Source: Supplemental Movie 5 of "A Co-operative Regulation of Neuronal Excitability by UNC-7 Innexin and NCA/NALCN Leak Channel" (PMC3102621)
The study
The authors combine mutations in unc-7, which encodes a gap junction protein (innexin), with loss of the NCA channel, and examine locomotion, neuromuscular junction recordings, synapse morphology and drug responses. They also put UNC-7 back in chosen tissues.

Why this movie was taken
It is one of a set of locomotion movies of different genotypes. It shows an nca(lf); unc-7(e5) animal, lacking NCA-1, NCA-2 and UNC-7, carrying a transgene that expresses wild-type UNC-7 under a pan-neuronal promoter. Companion movies show wild type, unc-7, nca(lf) and nca(lf); unc-7 animals without the transgene. One worm is seen in a single low-magnification transmitted-light view, apparently on a culture plate; no fluorescent marker is visible. The frames carry no labels, clock or scale bar. Frame interval, playback speed and scale are not stated; about half of the 289 frames are repeats.

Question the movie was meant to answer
How does this animal move and hold its body over time when UNC-7 is present in neurons but NCA is absent?

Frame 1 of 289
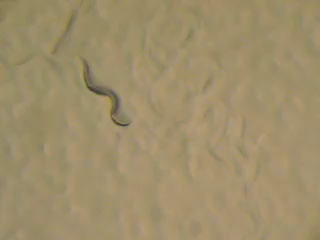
The worm's body is held in a series of alternating dorsal and ventral bends, so its motor circuit has at least been able to set up a crawling posture; one still frame cannot show whether that wave is travelling. In C. elegans, cholinergic motor neurons contract body-wall muscle on one side while GABA neurons relax the opposite side, and the bends pass along the body to push it over the agar. Premotor interneurons select forward or backward crawling. UNC-7 innexin forms gap junctions among neurons, including between these interneurons and motor neurons, while NCA-1 and NCA-2 supply a sodium leak that helps keep neurons excitable.

From other work, animals without NCA are "fainters": they start crawling, then stop abruptly, often with the body straightened. Loss of unc-7 also disrupts coordinated crawling. Here UNC-7 is returned to neurons only, with NCA still missing, so the test is how well the wave is sustained and whether pauses remain.

Now, bends of clear amplitude run through the midbody, and one tapered end is curled more tightly. The body is neither straight nor limp-looking, which argues against a fainted posture at this moment. I cannot yet tell head from tail. Faint curved grooves in the agar probably record earlier crawling, perhaps by other worms.

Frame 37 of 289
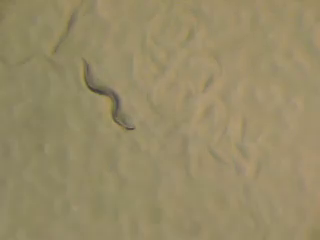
The worm moves mainly its tip over this interval, while the rest of its body barely advances. The lower tapered end uncurls, its tip flicks to the opposite side, then it swings back and reaches slightly farther out. Such a side-to-side sweep makes this end probably the head, where head and neck motor neurons such as the RMDs and SMDs can bend the muscles somewhat independently of the body motor circuit.

Behind it, the midbody bends keep nearly the same shape and place, and the other end follows by only a small fraction of a body length. That is slow forward creeping at most, without a full wave travelling down the body. The head motor circuit is therefore active, while body-wave drive appears weak or paused. The retained bends still argue against a straightened faint, but this could also be ordinary hesitation; with no known time scale, I cannot assign it to the missing NCA leak.

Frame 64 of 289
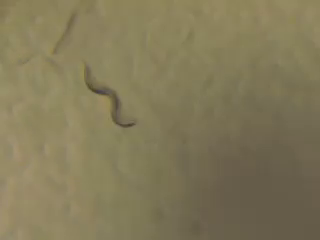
The worm's body wave is still stalled, while its head motor circuit stays active. The probable head goes from nearly flat to a hook bent toward the opposite side, holds that bend, then relaxes it slightly. Behind it, the midbody bends keep their shape and place against the grooves in the agar, and the probable tail tip shifts too little to count as crawling. The head bend therefore is not passing backward as a propulsive wave.

The retained curves suggest that body-wall muscle keeps its pattern of tone, or that the agar helps hold a relaxed body in place; transmitted light cannot separate these. The longer standstill makes a pause more convincing than slow creeping. Weak premotor drive without the NCA leak could cause it, but so could a spontaneous pause.

At the end, a large out-of-focus shadow falls beside the worm, probably the experimenter's hand or tool approaching. No contact or escape response is visible yet, but later movement may be provoked rather than spontaneous.

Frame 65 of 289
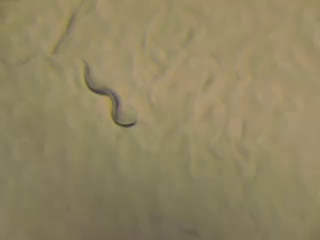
The worm's motor circuit gives no visible response in this single-frame step. Its midbody bends and probable tail keep their positions, and the probable head holds the same hooked bend, so the pause simply continues. The tiny difference at the head tip is too small to count as a new sweep.

The shadow has shifted away from beside the worm and spread into a broad dimming across the plate, which fits a moving hand or tool but could also be an adjustment of the lamp or mirror, so my earlier reading of an approaching tool is less secure. Nothing visibly touches the worm. One frame is probably too short for touch or vibration sensed by the mechanosensory neurons to reach the premotor interneurons and produce a reversal or forward run, so the lack of movement says nothing yet about whether this NCA-deficient animal can respond.

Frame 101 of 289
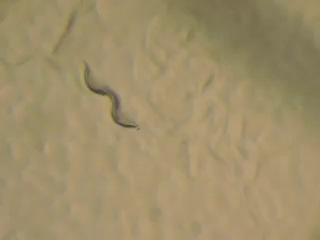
The worm's head motor circuit keeps working while its body wave stays stalled. The probable head relaxes its hook, partly bends back the same way, then flattens again with the tip turned slightly to the opposite side. These small bends stay near the head, while the midbody curves and probable tail hold their place. Head neurons such as the RMDs and SMDs probably still drive the neck muscles, while the ventral cord motor neurons are not passing a wave backward. The animal is therefore paused but neither straight nor wholly inactive, even with UNC-7 back in its neurons; no shown change separates missing NCA drive from an ordinary pause.

The shadow is now a blurred bar that crosses the plate repeatedly, so a moving hand or tool fits better than the lamp or mirror adjustment I considered. It evokes no run or reversal, but shadow alone is probably a weak stimulus for an eyeless worm, and no contact is visible, so its ability to escape remains untested.

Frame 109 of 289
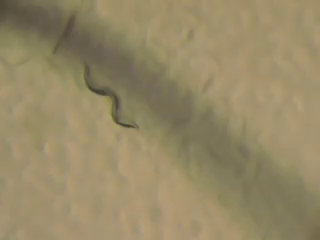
The worm's motor circuit stays paused, and over this short interval even the probable head makes no clear sweep. The midbody bends and probable tail keep their places, and the slight change at the head tip is no larger than frame-to-frame flicker. Such a brief quiet spell does not show that the head motor neurons have stopped firing.

The shadow moves in beside the worm, narrows and darkens into a rod, so a tool such as a worm pick is probably being lowered toward the agar, perhaps to prod the animal. No contact is visible, and its approach evokes no reversal or run.

If the tool touches, it will test a different route. In other work, gentle touch opens MEC-4 channels in the touch receptor neurons, which drive premotor interneurons for backward (AVA, AVD) or forward (AVB, PVC) crawling. A touch-evoked wave would suggest that the motor circuit can still run without NCA and that this pause reflects weak spontaneous drive.

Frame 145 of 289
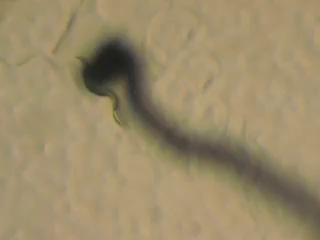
The worm's body-wave circuit engages at last: while the pick hovers and moves about its probable tail half, the animal slides toward that end along its own track. The probable head begins to draw in as the blurred pick passes over the tail half, and the opposite tip pushes out past the pick. The slide covers only about a tenth of a body length and is over before the interval ends, with the midbody bends staying in their groove.

If the sweeping end is the head, this is a short reversal, probably driven by AVA and AVD through A-type motor neurons. If my head assignment is wrong, it is forward movement instead. The pick is still well out of focus, so it is probably above the agar and touch is not the obvious cause. In other work, posterior touch favours forward runs, while vibration from a plate tap usually evokes reversal. Vibration from handling the plate or a spontaneous reversal would both fit.

The pick hides much of the body, so contact cannot be excluded. Whatever started it, the neurons can generate a coordinated backward movement without NCA.

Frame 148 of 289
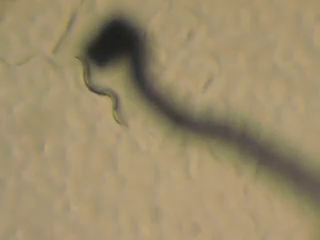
The worm has ended its short reversal, and it does not resume as the pick lifts. Both tips stay in place, and the body uncovered beneath the pick still holds smooth alternating bends. It does not follow the pick as it pulls away, so it is not stuck to it. The intact bends, with no kink or sideways shift, and the unmarked agar where the pick had been favour a wave driven by the worm's own motor neurons rather than a push.

The backward drive was therefore brief, about a tenth of a body length. In other work, NCA acts in premotor interneurons to keep the motor circuit active once crawling has begun [PMC5638609], so a quick stop would fit its absence. Wild-type worms also make very short reversals, and these few frames cannot tell a stop from a momentary hesitation. The posture is still bent rather than straight, so this is not a typical straightened faint.

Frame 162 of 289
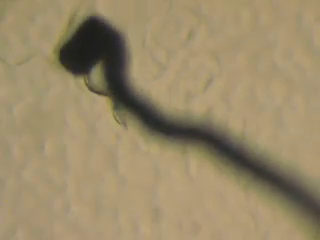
The worm's motor circuit has fallen quiet again after its brief reversal. Whenever the pick clears the body, both tips and every bend are where they were when it first lifted, so a real stop now looks likelier than a momentary hesitation. The probable head, which kept sweeping during the earlier pause, now makes no clear bend. Head motor drive may therefore be low too, though the interval is short.

This fits premotor interneurons that can start a wave but do not hold their activity without the NCA leak. A wild-type worm can also stop after a short reversal, so the stop alone does not prove this. The bends persist, so the worm has not straightened as in a typical faint.

The pick dips over the probable tail, lifts, then comes down again, sharper and so probably nearer the agar than during the reversal. When it lifts, the agar around the tail carries no mark, so it has probably not yet pressed down. The visible midbody and head do not respond, which says nothing about touch sensing until contact is made.

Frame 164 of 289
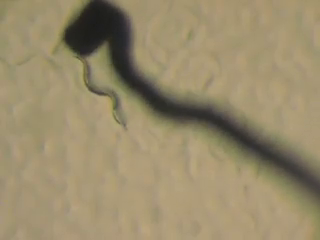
The worm's motor circuit stays quiet as the pick lifts off its probable tail half again. The newly uncovered bends run smoothly into the midbody curves, which keep their places, and the probable head tip has neither advanced nor withdrawn. The pick's second approach has therefore been followed by no forward run or reversal so far, whereas the animal slid backward during the first, when the pick was farther from focus and probably higher above the agar.

That contrast suggests the first slide did not need touch. Two explanations for the present stillness remain open: the pick has not reached the agar firmly enough to open the touch receptors' channels, or the response is delayed beyond these two frame steps. Weak premotor excitation without the NCA leak is a third, but it can only be judged once contact is clear. The body has not been displaced or kinked, so nothing shows that the pick pressed on it, and the retained bends still argue against a straightened faint.

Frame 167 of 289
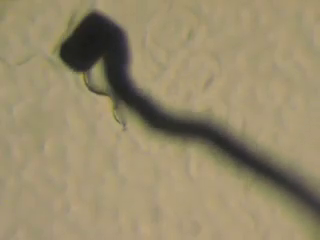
The worm's body-wave circuit still does not engage as the pick comes back down over its probable tail half. The bends that stay visible keep their shape and place, with no forward run and no slide toward the tail like the one that followed the first approach. The extreme tip of the probable head seems to turn slightly back under itself and stays so in the last two frames. If real, this is a small flexion by head motor neurons and muscle, not the start of a reversal, since the head has not drawn in along its track; it is close to the limit of what this blurred image can resolve.

The body is not pushed or kinked, so firm contact remains unproven, and the stillness cannot yet be read as failed touch transmission without NCA. The pick now hides the tail half, so a small movement there could be missed.

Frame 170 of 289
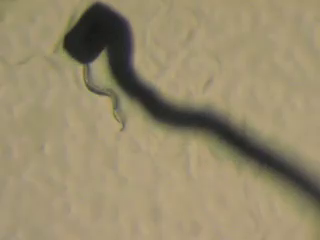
The worm's body-wave circuit remains quiet as the pick draws back slightly from its probable tail half. The newly exposed stretch runs smoothly into the midbody bends, which keep their places, so the body was neither dragged nor pressed out of shape and no forward run or reversal has begun. The extreme tip of the probable head still hooks back, and looks a little clearer than before. That modestly supports a small, held flexion by head motor neurons and muscle, but it remains near the limit of resolution and is not passing backward as a wave.

If the pick did touch the agar this time, premotor excitation probably stayed below what is needed to start crawling, as might be expected without the NCA leak. Contact is still unproven, so too weak a stimulus explains the stillness equally well. The retained bends continue to distinguish this pause from a straightened faint.

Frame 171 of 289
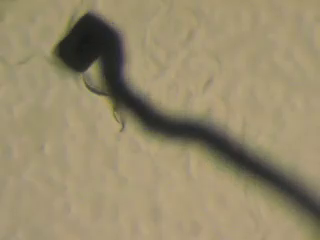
The worm shows no crawling response in this single-frame step. The pick advances again over the tail half and now overlaps part of the midbody. The midbody bends still visible on either side of its shaft keep their place, and the probable head neither draws in nor pushes forward. The head tip keeps its small hook, which makes a held flexion, from steady head-muscle tone or from the agar holding it in place, more likely than a passing flicker.

A shaded fringe now borders the pick's end on the agar, so it may be just starting to press on the surface beside the tail. The strip of tail at its edge looks slightly narrower, but that is too small a change to show that the body has been pushed. Even if contact begins here, one frame is probably too short for touch receptor neurons to recruit the premotor interneurons and start a wave. This stillness therefore adds nothing for or against weak drive without the NCA leak.

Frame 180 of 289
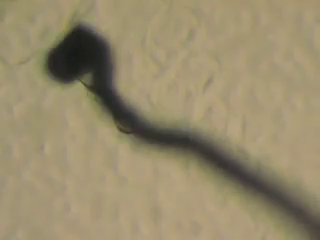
The worm is now almost certainly being prodded at the tail, and its forward-crawling circuit begins to answer. Right after the pick advances, its end comes into its sharpest focus with a fringe of deformed agar, and the visible tail half leaves its old curved track and lies straighter and to one side, so the pick has probably pushed it. The probable head at first keeps its small backward hook. Then it unhooks, swings to the opposite side and pushes out by about a tenth of a body length before the pick lifts enough to blur. The bend in the midbody stays near its groove while the head lengthens beyond it, as at the start of a forward run.

This sequence fits posterior touch exciting PVC and AVB, with head motor neurons such as the RMDs and SMDs switching drive to the opposing neck muscles. In other work, touch receptor neurons themselves need UNC-7 to sense touch [PMC7010410], so UNC-7 returned to all neurons could help the worm feel the prod as well as move. The head also swept spontaneously earlier, and the pick then swings across the head region and still hides the tail tip, so part of the displacement could be passive.

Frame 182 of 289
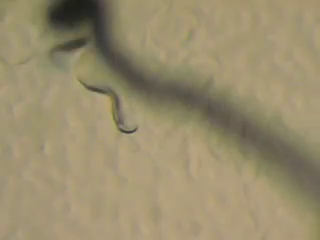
The worm has already moved forward, as the lifting pick now reveals. Compared with its long halt before the last prod, the probable head lies farther out and the tail tip has come forward, both by roughly a sixth of a body length. The old bend in the tail half is gone. The uncovered body shows a strong curve at the head, a nearly straight stretch behind it, a sharp midbody bend and a gently curved tail. Neck muscles on one side are probably contracted under RMD and SMD drive. Over these two steps the tips shift little, so the advance happened mainly while the pick was down.

The head gained almost as much as the tail, while the midbody bend stayed in place, so most of the displacement looks like the worm's own forward slide rather than a push. The tail now lies off its former groove, however, so the pick probably also shoved it sideways. A dark mark lies just behind the tail, where the pick's end rested and where the agar was plain before, which makes a dent or residue from real contact likely. A forward start after posterior contact fits PVC and AVB driving B-type motor neurons.

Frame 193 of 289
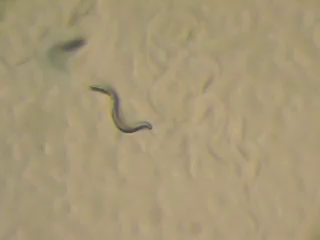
The worm's forward run continues now that the pick is gone: the probable head pushes outward step by step, and the probable tail draws in by a similar distance, roughly a seventh of a body length. Each bend stays nearly fixed on the agar while the body slides through it, so relative to the body the wave passes toward the tail, as in forward propulsion. The head also starts a new bend at its tip, opposite to the one behind it, so head and ventral cord motor neurons now appear to work together.

Because the run goes on after the pick has left view, the pick is not dragging the worm. The dark mark behind the tail also remains, which rules out the pick's shadow or reflection and supports a dent or residue from contact. A prod to the tail acting through PVC, AVB and B-type motor neurons is therefore the likeliest trigger, although one trial cannot exclude a spontaneous start. With neuronal UNC-7, this animal can generate a forward wave without NCA; how long it lasts is still open.

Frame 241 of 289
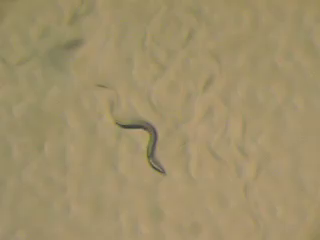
The worm's forward-crawling circuit sustains its drive: the animal advances by about half a body length with no pick in view. The head curls to one side, then makes a fresh bend to the other. The first curl ends up as the main midbody bend, while the older midbody bend has reached the tail. Relative to the body, the wave therefore travels backward, as expected if B-type motor neurons pass each bend along while GABA neurons relax the opposing muscle. The tail follows the head's path with little slip, leaving a groove in the agar.

The sweeping end leads the run, which strengthens its identity as the head and the reading of the earlier slide as a reversal.

The drive here outlasts the prod, so with UNC-7 in neurons this animal can coordinate and maintain a wave for at least this stretch without NCA. The head advances less per step toward the end, so the drive may be waning, but the animal has neither stopped nor straightened.

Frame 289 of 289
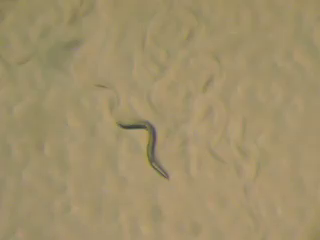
The worm's forward-crawling circuit loses its drive and the run ends. The head advances less than a tenth of a body length, nearly all of it early, and the tail draws in about half as much. At first the head tip still flicks to one side and then the other, so head motor neurons such as the RMDs and SMDs are active, but neither bend passes backward. The head then settles into a nearly straight line and stays so to the end, while the midbody bend keeps its place.

A halt with a straight, still front end is how a faint is recognised in other work: animals without NCA arrest suddenly and the anterior body becomes straight [PMC5638609]. The single nca(lf) animal in the companion movie stops in the same way soon after being prodded, with its front straight and its rear still wavy. The companion animal lacking NCA and UNC-7 without the transgene keeps bending until its movie ends. Neuronal UNC-7 has therefore probably restored the fainting that loss of UNC-7 relieves, because without the NCA leak premotor neurons cannot hold their activity. With one animal per genotype, an ordinary pause is not excluded.

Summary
Premotor interneurons select crawling direction, ventral cord motor neurons pass bends along the body, and head motor neurons can bend the neck separately. The NCA leak helps keep these neurons excitable; here it is missing, with UNC-7 returned to neurons.

From frame 1 to about 120, the worm stays nearly in place with its body bent, creeping less than a tenth of a body length, while the probable head sweeps and hooks. While a still-blurred pick moves about the tail half (about 130–140), the worm slides about a tenth of a body length tailward, probably a short reversal, then stops. It stays still through further approaches (148–171), apart from a small head-tip hook. The pick then touches down at the tail (172–179): the tail is pushed off its track and the agar is left marked. The head swings to the opposite side, and the worm has moved forward about a sixth of a body length when the pick lifts (182). The run continues without the pick, another seventh of a body length (182–193) and then about half (193–241), confirming that the leading, sweeping end is very likely the head. The drive then fades: the head flicks, settles nearly straight and stays still, while the midbody remains bent (241–289).

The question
With neuronal UNC-7 and no NCA, this animal moves in short bouts separated by long stops. It forms a coordinated forward wave after a prod to the tail (172–241) but stops after less than one body length, with its front end straight and its midbody bent. That matches the published fainter posture, in which the anterior body straightens [PMC5638609]. It also matches the companion nca(lf) animal, which is prodded, runs briefly and halts with a straight front. The companion animal lacking both NCA and UNC-7, also prodded, keeps bending to the end of its movie, and the unc-7 animal with the same kind of transgene keeps crawling after its prod. The comparison therefore suggests that UNC-7 in neurons is enough to bring back NCA-type fainting. It rests on one rescued animal with no time scale, so an ordinary pause cannot be excluded.

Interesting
1. The head keeps bending while the body wave is stalled (1–101). Head motor neurons may depend less on the NCA leak than premotor or ventral cord neurons. The dissociation is fairly clear; its cause is a guess, since normal pauses can include head movement. Calcium imaging of RMD/SMD, AVB and B-type neurons across genotypes would test it.

2. Only the approach with clear contact is followed by a forward run; sharper hovering without a mark evokes none, and the reversal occurs while the pick is well out of focus. This fits posterior touch driving forward crawling, with the reversal spontaneous or caused by vibration. Touch receptor neurons themselves need UNC-7 [PMC7010410], so the transgene may restore touch sensing as well as motor circuit function. Confidence is moderate for the prod, low for the reversal's cause. Calibrated tail touch in animals with UNC-7 returned only to touch neurons or only to premotor neurons would separate these roles.

3. The run weakens before stopping, and the front straightens while the midbody stays bent (241–289), as in the nca(lf) companion. Drive may fail from the front backward, or agar may hold a relaxed midbody in shape. The shared posture gives moderate confidence in the pattern, low in its cause. Imaging muscle calcium along the body during halts would distinguish them.

